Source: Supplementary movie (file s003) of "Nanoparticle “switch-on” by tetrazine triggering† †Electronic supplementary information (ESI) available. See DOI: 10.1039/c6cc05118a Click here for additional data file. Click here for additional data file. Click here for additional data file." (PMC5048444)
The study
The authors make self-assembled nanoparticles from a PEG-b-PAGE block copolymer, which can be loaded with the anti-cancer drug doxorubicin. They add a small molecule, a tetrazine, designed to react with the polymer, and test what this does to the particles, the drug cargo and cultured PC3 human prostate cancer cells.

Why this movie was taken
It belongs to the cell viability experiments, in which PC3 cells were incubated with empty or doxorubicin-loaded nanoparticles, with or without tetrazine (50 µM), at 37 °C in 5% CO2. The movies were made by continuous image capture under a microscope. The file has no descriptive caption or label, so which of these conditions is shown is unsure. It is a single greyscale panel with black side borders, apparently transmitted light; no fluorescent marker is shown in colour. The matching experiment lasted 72 h, but no clock, frame interval or scale bar is seen in the supplied frames, so the movie's exact time span is not known.

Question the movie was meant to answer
How do the number, shape and attachment of the PC3 cells behave over time during incubation with the nanoparticles, if they change at all?

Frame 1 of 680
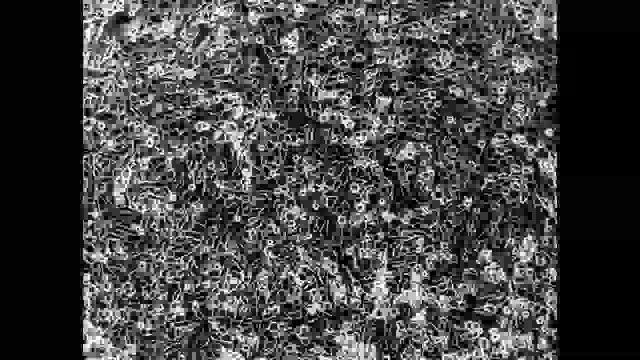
PC3 cells, a line from a bone metastasis of human prostate cancer, grow attached to the culture surface: adhesions and the actin cytoskeleton hold them flat, and they round up to divide, or when they lose their grip or die. Here they share their medium with PEG-b-PAGE nanoparticles, which are far too small to see and which cells of this kind generally take up by endocytosis. Tetrazine probably reacts with the allyl side groups of the PAGE block, making the core more polar and loosening its hold on any doxorubicin. Released drug that reaches the nucleus intercalates into DNA and traps topoisomerase II, so damaged cells stop dividing or die, usually over many hours. The movie tests whether the cells keep multiplying and stay spread, or round up and detach, though which treatment they received is unknown.

At the start the population appears dense, with short linear edges, probably borders of spread cells, across nearly the whole field and only small dark gaps between them. Scattered bright-rimmed rings are probably rounded cells, either dividing, not yet spread or dying; one frame cannot separate these. Compression breaks up the outlines, so neither cell counts nor individual health can be judged, and this frame serves as the baseline for coverage and rounding.

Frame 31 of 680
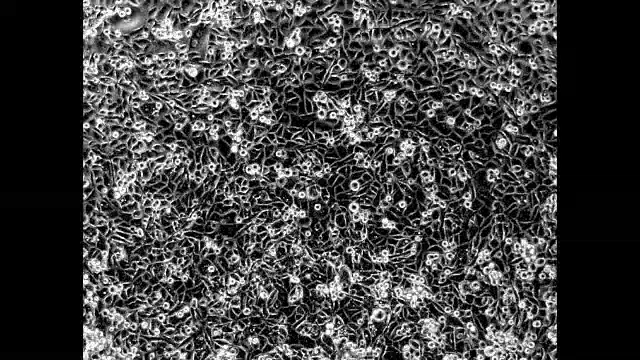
The PC3 cells form a nearly confluent, firmly attached layer, with no sign so far of general detachment. As the starting compression clears, thin borders resolve into a mesh of polygonal and spindle-shaped cells held flat against the surface and one another. This corrects the baseline: many dark patches I took for gaps are the interiors of spread cells, so the sharper outlines are not new spreading.

Many rounded cells, singly and in tight clusters, lie among or probably on top of the spread ones. Their bright rims fit phase contrast, where thick, round cells refract light strongly. Some change place or grouping once the outlines are clear, so they are probably loosely held, while a few large ones stay put throughout. Mitosis, crowding and early death could all produce rounding, and without a frame interval its duration cannot separate them. Coverage holds steady, so no drug effect can be claimed yet.

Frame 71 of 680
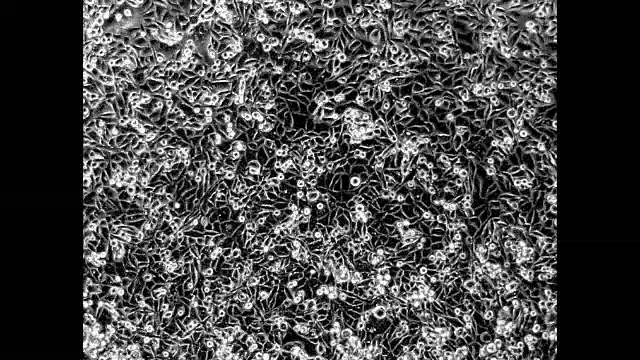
The PC3 cells stay attached as a near-confluent but mobile layer: spread cells shift against their neighbours and redraw the mesh of borders. Many look narrower and more spindle-shaped, especially where broad polygonal cells lay before. Actin-driven migration and crowding probably both contribute; early retraction could look similar, but coverage hardly falls. The one exception is a small dark opening with a few bright grains that appears beside the large round cell lower down, too local to signal retraction of the layer. PC3 cells lack α-catenin (PMC3554680), which weakens the link from cadherins to actin and may help cells slide past one another.

Rounded cells near the centre gather from a loose group into a compact clump, which becomes clearest late in the interval. They probably stick to each other more than to the surface and are carried by cells moving beneath. One large round cell beside it remains round and almost in place throughout, unlike a cell that completes division and respreads; it may be arrested, multinucleate or dying. Widespread toxicity is still not evident.

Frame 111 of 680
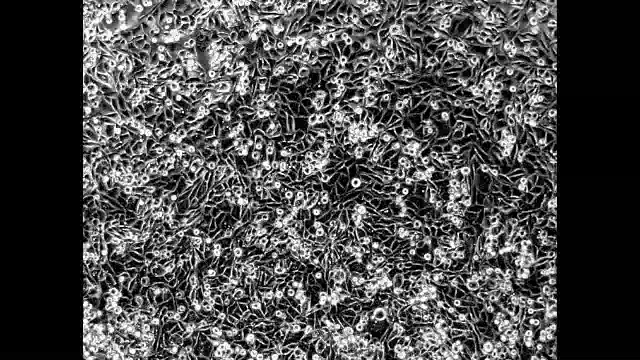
The PC3 layer is packing more tightly while staying attached: in the central area, where broad polygonal cells lay, narrower cells with closer borders now fill much of the space, many lying side by side in short parallel streams. Neighbours migrating in would do this, and so would division, since daughters must share the same surface; no division can be followed here, so growth is likely but unproven. Narrowing without wide new gaps argues against general retraction, although the small opening beside the lower large round cell stays uncovered and becomes clearer.

Rounded cells look more crowded in places, especially near the lower edges, perhaps because dividing or weakly attached cells are squeezed upward; early death remains possible. The central clump loosens and regroups rather than tightening steadily, so my earlier picture of compaction describes a passing arrangement of loosely held cells. The large round cell beside it, and another lower down, still neither divide nor respread, making ordinary mitosis less likely for these two. Population-wide toxicity is not visible.

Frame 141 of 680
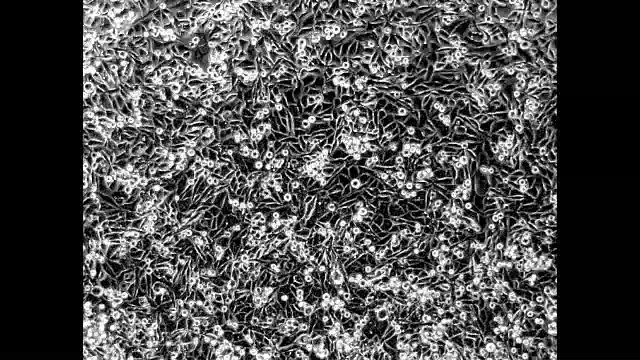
At least some PC3 cells are probably still dividing. Beside the narrow strip of elongated cells right of centre, a large rounded cell appears where none was evident before, and in the very next picture a touching pair of smaller round cells replaces it and stays in place. This is the order expected of mitosis: a cell loosens its adhesions, stiffens its cortex into a sphere, and cytokinesis leaves two daughters. Two unrelated cells drifting together could mimic it, and the daughters have not visibly respread. Each picture is held for ten frames, so if the movie spans the full 72 h this sequence would take roughly one to two hours, plausible for mitosis.

The other large round cell, lower down, keeps its place and most of its rim, though the rim looks slightly thinner by the end; the central one stays round. Loosely held cells gather into a second clump beside the central one. The layer stays attached, with only the small opening beside the lower round cell uncovered and no general toxicity visible.

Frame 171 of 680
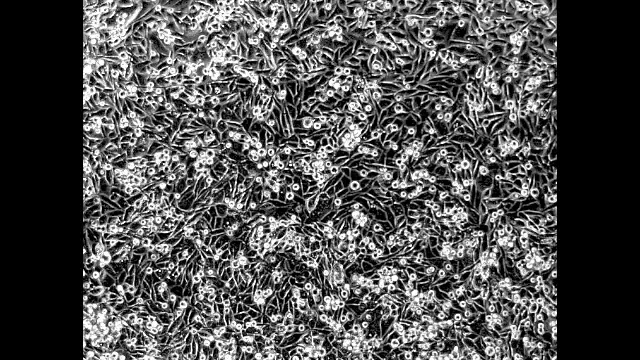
The PC3 layer keeps rearranging without letting go of the surface. Right of centre and below it, part of the polygonal mesh gives way to narrower spindle cells lying in parallel, and toward the upper right similar cells form fanned streams. Crowded, motile cells probably align because they slide along one another more easily than across, which extends the earlier packing. A temporary contrast shift midway makes rounded cells stand out differently, so I cannot claim their number rose.

The touching pair proposed as daughters stays together, and a smaller round cell joins it to make a short row that turns slightly. Staying in contact strengthens the case for a real division, but neither cell has flattened, so respreading is not shown.

The large round cell lower down loses its bright rim early, leaving a fainter, grainy patch; flattening, being overlaid or breaking up would all fit. The opening beside it remains, now with small round cells lying on it.

The upper central clump draws into a tighter mass while its neighbour stays looser, again suggesting weakly anchored cells sticking together. The large central cell remains round and in place, strengthening the case against ordinary mitosis. General detachment is not visible.

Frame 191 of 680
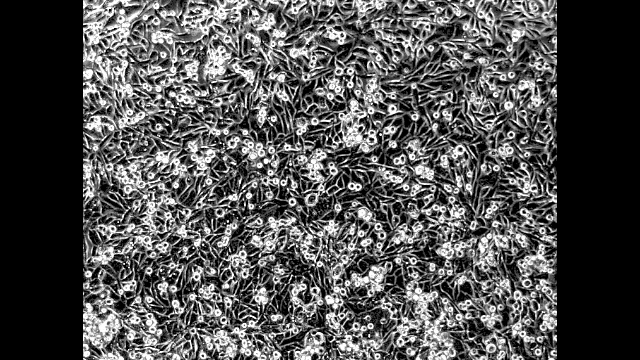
The large round cell beside the central clumps very probably divides: between one picture and the next, late in this interval, a touching pair of smaller round cells takes its exact place, each roughly four fifths of its diameter, as expected when one sphere splits in two. This overturns my case for lasting arrest there; a long delay followed by cytokinesis now fits better. The cell had been round since the first readable pictures, so if the movie spans 72 h the delay lasted at least about 18 hours, far beyond a usual mitosis. Damaged DNA, a faulty spindle or poor anchorage could hold a cell round like this. Each picture is held for ten frames, so the split itself is missed.

Toward the lower right, spread cells part around a small bare patch, which widens and then is largely covered as neighbours extend into it. The layer can therefore still close small openings by migration, although the older opening lower down stays uncovered. Rounded cells just below spread from a tight clump into an arc, then scatter, consistent with weak anchorage. No general detachment or clear drug effect is visible.

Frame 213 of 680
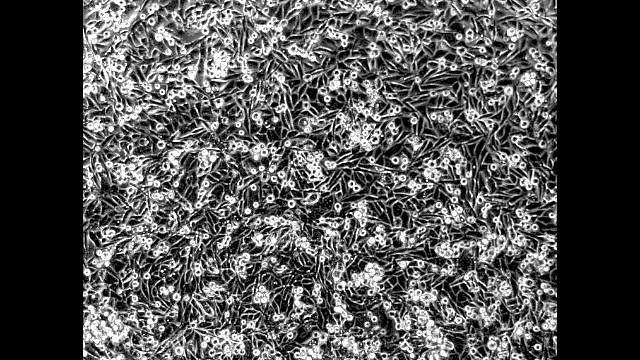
The attached PC3 cells keep crawling and realigning, while the rounded cells above them increasingly stick together. Toward the right, broad polygonal cells give way to a stream of narrow spindles, and the small bare patch near them is now covered. Intact migration probably explains this: attached cells still extend protrusions into free space. A small dark patch just below centre stays open, perhaps bare substrate, too local to signal detachment.

Several loose groups of rounded cells draw into compact clumps, notably below centre and in the lower left corner. Cells with weak hold on the surface would aggregate this way whether they are dying, crowded out or viable, so clumping alone does not show drug toxicity.

The touching pair right of centre, probably last interval's proposed daughters, stays together but turns. That favours a real division over chance contact, yet both stay round, so successful exit from mitosis and respreading remain unproven.

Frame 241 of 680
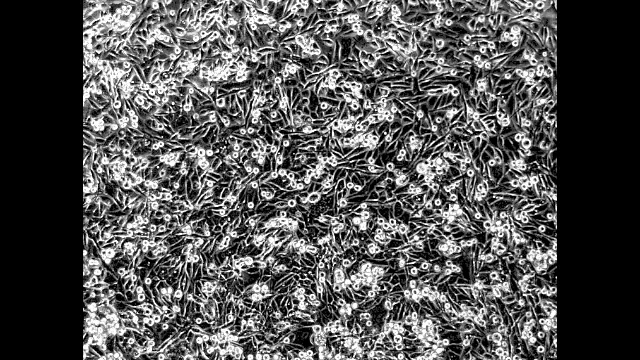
The loosely held PC3 cells are being redistributed as the attached layer moves beneath them. At the centre, a rounded clump loosens into a curved string of separate cells, while the clump above it flattens into an elongated band. Toward the upper left, another clump stays compact for most of the interval, then thins late. Weak cell-cell adhesion and traction from crawling cells below probably pull these groups apart, so last interval's clumping was not a steady trend. Late respreading of some cells is possible, but none can be followed doing it.

The proposed daughter pair right of centre remains together and round. Normal daughters usually flatten soon after cytokinesis, so this weakens the case for a successful division; two poorly attached or failing cells fit as well.

The dark patch below centre stays open, and another small one appears near the top between elongated cells. These are probably bare substrate exposed by migration or local cell loss. The rest of the layer holds, so widespread toxicity is still not shown.

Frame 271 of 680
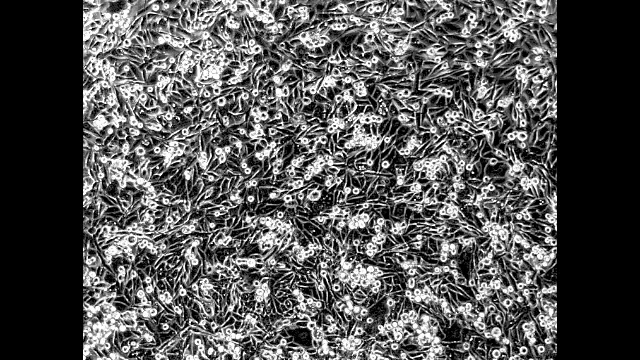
The PC3 layer is still held by adhesion and migration, but its upkeep looks less even. Spindle cells around and below the centre realign into new side-by-side streams, so crawling continues, while small dark openings become clearer in the lower half, especially near the bottom edge and lower right. Streaming cells probably pull these apart faster than neighbours fill them; local cell loss could contribute. The speckled patch below centre stays fixed as cells move around it, fitting bare substrate with residue, or one very flat cell.

Rounded cells regroup again: the curved string at the centre breaks up and bunches nearby, and the upper-left clump that had thinned becomes compact, confirming that such clumps are reversible.

Clusters of tiny bright grains show among the cells, one persisting above and right of centre and another, left of centre, fading. Apoptotic fragments are possible, but so is ordinary debris, and without a death marker I cannot choose. Population-wide detachment is still not visible.

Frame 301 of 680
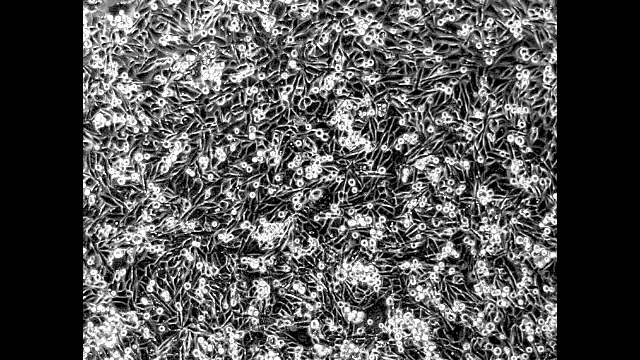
The attached PC3 cells are still repairing the layer by crawling, so last interval's unevenness is not a steady decline. Right of centre, spindle cells turn from mostly sideways or oblique courses into steeper streams, and new borders cross the dark opening among them. The larger opening toward the lower right is also mostly covered, while the one near the bottom edge narrows. Protrusion and traction by surviving cells probably do this; division could add cells, but none can be followed.

The clump above centre is drawn out into a steep band, and the ring of rounded cells to its right breaks up, again fitting weak anchorage. The proposed daughter pair turns further yet stays round, so successful mitotic exit looks still less likely.

The grains above and right of centre gather into a compact, rounded cluster that stays put. One fragmenting or vacuolated cell now fits somewhat better than scattered debris, but apoptosis remains unproven. No general detachment is visible.

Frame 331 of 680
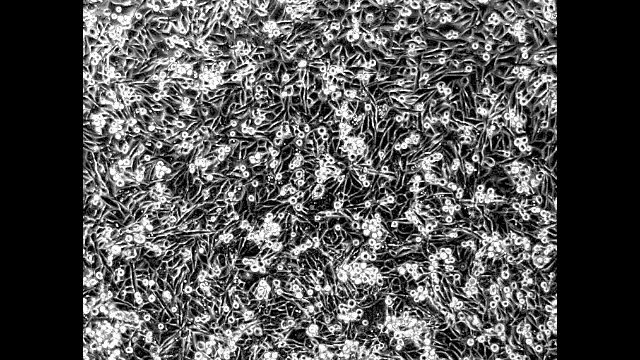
The attached PC3 cells keep crawling, while loosely held cells above them regroup. To the right, a small rosette of spindle cells around a rounded group breaks up and leaves mostly sideways cells beside a few rounded ones, so even this organised contact is temporary. Above centre, the steep band of rounded cells shortens into a compact clump, and a loose row below and right of centre gathers into another. Moving neighbours probably bring these cells together, and weak anchorage lets them stick; clumping still does not distinguish dying from viable cells.

The proposed daughter pair shifts a little together and turns, but can still be followed to the end, side by side and round. If the movie spans 72 h, that is about 15 hours after the split without respreading, so these daughters are probably poorly anchored, arrested or dying rather than healthy.

The grain cluster above and right of centre stays in place but loosens, weakening my case for one intact cell; breakdown remains possible. A brief contrast change midway prevents counting, but the layer still covers most of the surface, with no mass detachment.

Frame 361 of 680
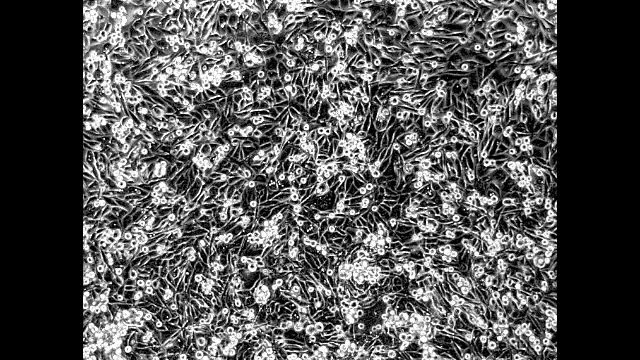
The attached PC3 layer keeps crawling while loosely held cells regroup, and any sign of death is weak. In the small clump right of centre, which is first drawn into a row and then splits, one large rounded cell takes on a lumpy rim. Membrane blebbing would look like this, because apoptotic actomyosin contraction pushes the surface outward; small neighbours sticking to it would too. Its outline is still closed at the end, so fragmentation is not seen, and the bright grains just below the row were already there at the start rather than coming from it.

The grain cluster above and right of centre ends within a rounded outline, so one fragmenting or vacuolated cell again becomes plausible after I had weakened that case. The proposed daughter pair stays together and round.

Spindle cells above and left of centre gather into a radial rosette, while the compact clump above centre opens into a looser ring, fitting continued migration and weak anchorage. The speckled patch just below centre and the opening farther down persist, but the surrounding layer does not peel away.

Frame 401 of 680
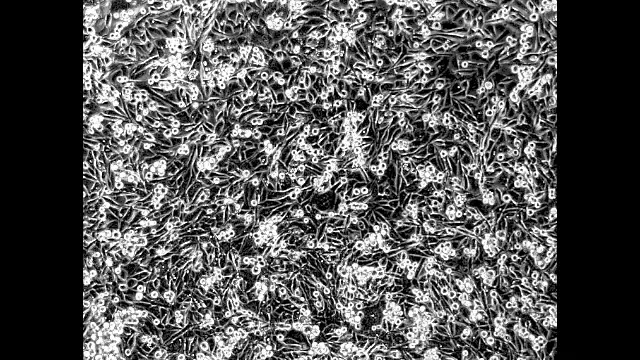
The PC3 cells still attached to the surface keep generating enough traction to reorganise the layer. To the right, spindle cells that lay at mixed angles gather into a long, steep stream, and below centre narrow cells line up and cover much of a former dark opening. Migration and crowding probably drive this, so the layer has not lost its capacity to repair itself.

Loosely held cells rearrange as well: two clumps above and at the centre join into a ragged vertical band, while the compact clump below centre spreads out and loses its clear outline. Weak anchorage explains both directions of change; some respreading is possible, but no cell can be followed doing it.

Small groups of bright grains appear among the spindle cells right of centre, including one tight cluster that lasts to the end. Apoptotic fragmentation fits, as does trapped debris, so death remains possible but local. The speckled patch just below centre stays uncovered, and there is no mass detachment.

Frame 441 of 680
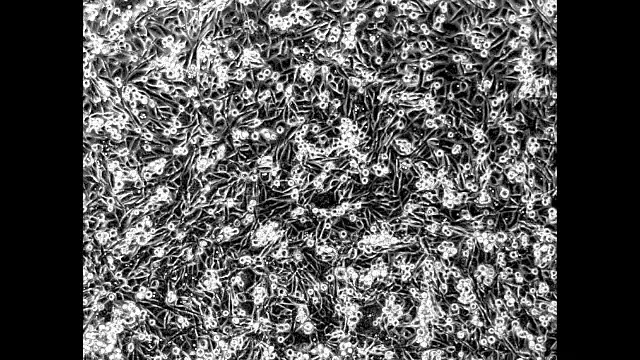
The attached PC3 cells still pull and crawl strongly enough to undo their own patterns. To the right, the long, steep stream breaks up early into shorter cells at mixed angles, while above and right of centre neighbours form a tighter sideways bundle that lasts. Alignment therefore seems local and temporary, probably set by contact and crowding. The speckled patch just below centre, uncovered for so long, flattens a little as spindle cells and a row of rounded cells press on its edge, but it loses little of its area. Its specks keep nearly the same arrangement from one picture to the next, which fits residue on bare substrate better than moving organelles inside one very flat cell.

Among loosely held cells, the ragged central band bunches and broadens sideways, while a group below and right of centre packs into an elongated clump, again fitting weak anchorage.

Small groups of bright grains become more noticeable among the spindle cells, including one that persists above the central clump. Fragments from scattered apoptosis are possible, but debris or a focus change could contribute, and no cell is clearly followed to death. Mass detachment is still not visible.

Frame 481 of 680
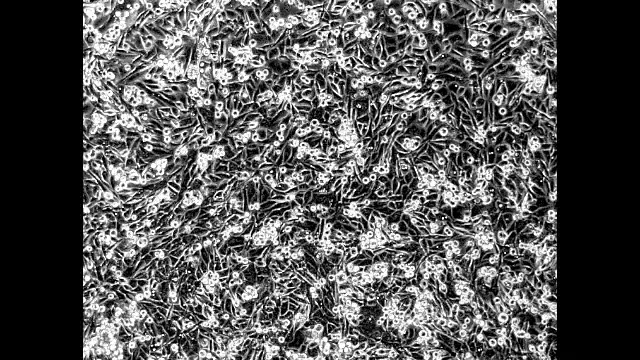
The attached PC3 cells keep crawling into free space. The speckled patch just below centre shrinks late by roughly half as spindle cells extend across it, which strengthens the reading of crossable substrate, though part of it stays dark. The larger opening farther down stays bare. Toward the right, broader polygonal cells become clearer among the spindles by the end, so the earlier narrowing was not one-way; local room to spread probably matters.

Loosely held cells redistribute again. A row left of centre disperses early, the broad central band loses its left side but keeps a steep right arm, and the elongated clump below and right of centre shortens and loosens. Traction from moving neighbours probably pulls apart weak contacts.

A large round cell toward the right holds its place for most of the interval, then can no longer be identified; respreading, division, or loss all fit. A compact grain cluster right of centre persists, consistent with one vacuolated or fragmented cell, but not spreading death. No mass detachment is visible.

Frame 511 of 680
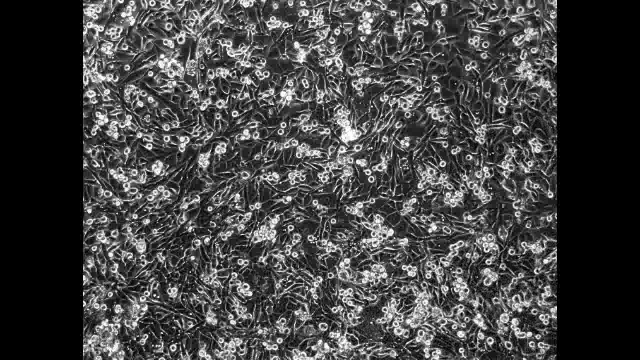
The PC3 layer stays attached but moves more slowly than it did: successive pictures now share much more of their pattern (correlation about 0.65, against about 0.45 around frames 151–231). Crowding probably slows it, as in other monolayers where rising density lowers cell speed (PMC5990758); nutrient loss or drug stress would also fit. The loosely held cells above centre pile up more tightly. Their steep arm shortens and thickens at its lower end into a mass that remains intensely bright when the overall contrast drops at the end, so cells there are probably stacked. Traction from crawling neighbours and sticking between rounded cells would do this; dying cells could gather the same way.

To its right, the rounded group at the hub of radiating spindle cells dwindles to a few cells, and a small dark opening becomes clearer just above it. The spindles probably pull this space open as their neighbours move off, though local cell loss would look similar.

The late contrast drop makes cells look sparser, but thin borders still cross most of the surface, so this is not detachment. Many bright masses now resolve into separate rings, so my earlier notes probably overstated how compact some clumps were. No widespread death is visible.

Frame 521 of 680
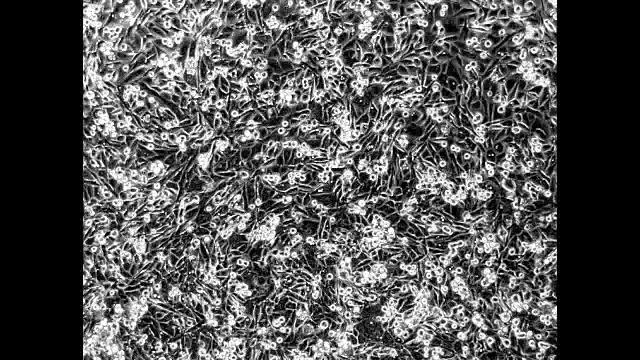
The PC3 layer remains attached through this short interval, and most of the apparent change is image contrast returning rather than cells spreading or multiplying. Borders that had faded come back in nearly the same places: toward the left, the oblique stream of spindle cells keeps its course, and several rounded clumps along it hold their positions. This supports the earlier view that the sparse look was not detachment, and it means the brighter rims now cannot be counted as new rounding.

Real movement is modest. A loose trio of rounded cells beside that stream no longer keeps its arrangement, probably because crawling neighbours carry weakly held cells. The mass above centre looks less solid even at higher contrast, so the stacking I proposed was probably brief or partial. The small opening to its right looks narrower, with cell borders around it, while the larger one near the bottom persists. No cell can be followed through division or death here.

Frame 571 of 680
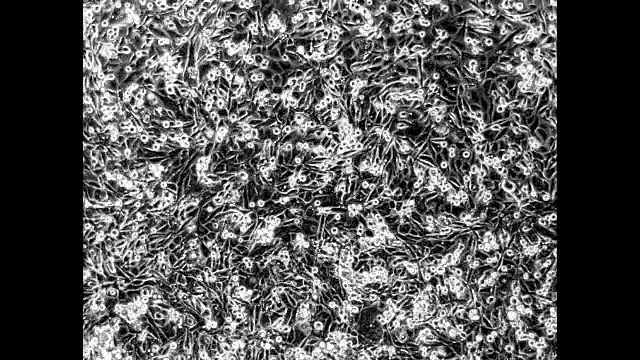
Movement in the PC3 layer is clearly dying down. Successive pictures resemble each other more than at any earlier time (correlation rising to almost 0.8), across the whole field and without loss of sharpness, so cells are shifting shorter distances. Crowding probably contributes, and exhaustion of the medium or drug stress could too. What movement remains still realigns cells: below and right of centre, long spindle cells line up sideways into a bundle that becomes clear midway and lasts. Just above it, the broad band of rounded cells shrinks to a smaller clump. Crawling neighbours probably pull the band apart; respreading or loss of some cells would look similar.

Near the centre, a row of rounded cells closes into a nearly continuous chain, then loses definition late. Two groups below it merge and then loosen, again fitting weak, reversible contacts. The mass above centre stays in place but grows more ragged, so it is more persistent than my last note implied, though not compact.

To its right, spindle cells radiate around dark spaces by the end, so the narrowing I noted earlier did not lead to lasting closure. The proposed daughter pair is still there, side by side and round. The larger bottom opening also persists. The surrounding layer holds, and no new division or death can be followed.

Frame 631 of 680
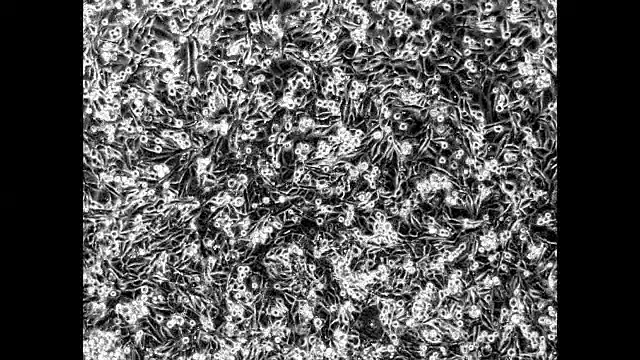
The attached PC3 cells move only slowly now, but still have enough traction to realign a little and to reshape the loosely held cells. Below and left of centre, spindle cells lengthen into an oblique bundle midway, and the rounded clump beside it is drawn out along the same line, probably carried or squeezed by them. The mass above centre changes from a steep band to a broader, looser group in which single rings show, again fitting weak, reversible contacts. Over most of the field neighbours keep their places from picture to picture, which fits a crowded layer settling; failing cells would slow too.

Just below centre, small bright grains become more obvious early and persist beside a dark, arched space that grows clearer. Local breakdown of dying cells, with neighbours pulling the space open, would fit; trapped debris would too, and no cell is followed to fragmentation.

A few small round cells left of this space stay round and only drift apart, so they show no respreading. The bottom opening persists too, but the surrounding layer holds, without mass detachment or a clear drug effect.

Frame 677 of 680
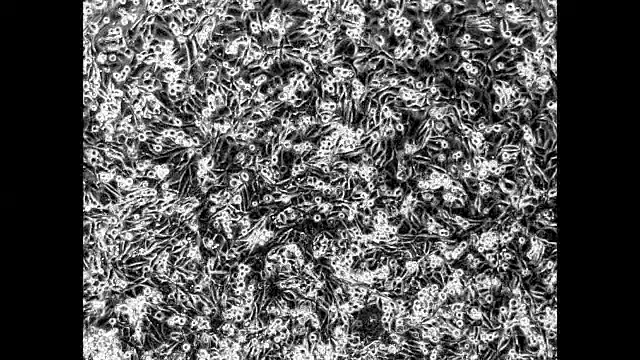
The PC3 layer ends the movie attached but moving less than at any earlier time: successive pictures are now nearly alike, with spindle cells keeping both place and alignment. At the centre, loosely held cells draw together by mid-interval into a compact clump of distinct rings, which then holds, while steep spindle cells above it and fanned ones to its lower right stay aligned. Traction from these neighbours probably herds the rounded cells together. The clump to the upper left opens into an arc around a dark space, so such contacts remain reversible.

Left of the central clump, a large, round, grainy cell swells slightly, then loses its outline, leaving smaller bright bodies. Death and fragmentation would fit; so would flattening, or separation of a tight cell group.

The bottom opening stays bare, and small cells below centre stay round. Over the movie, division is well supported in two places and local death only suggested, without mass detachment. That argues against rapid, population-wide killing. The late slowing could come from crowding, spent medium or slow drug stress, so the treatment cannot be identified.

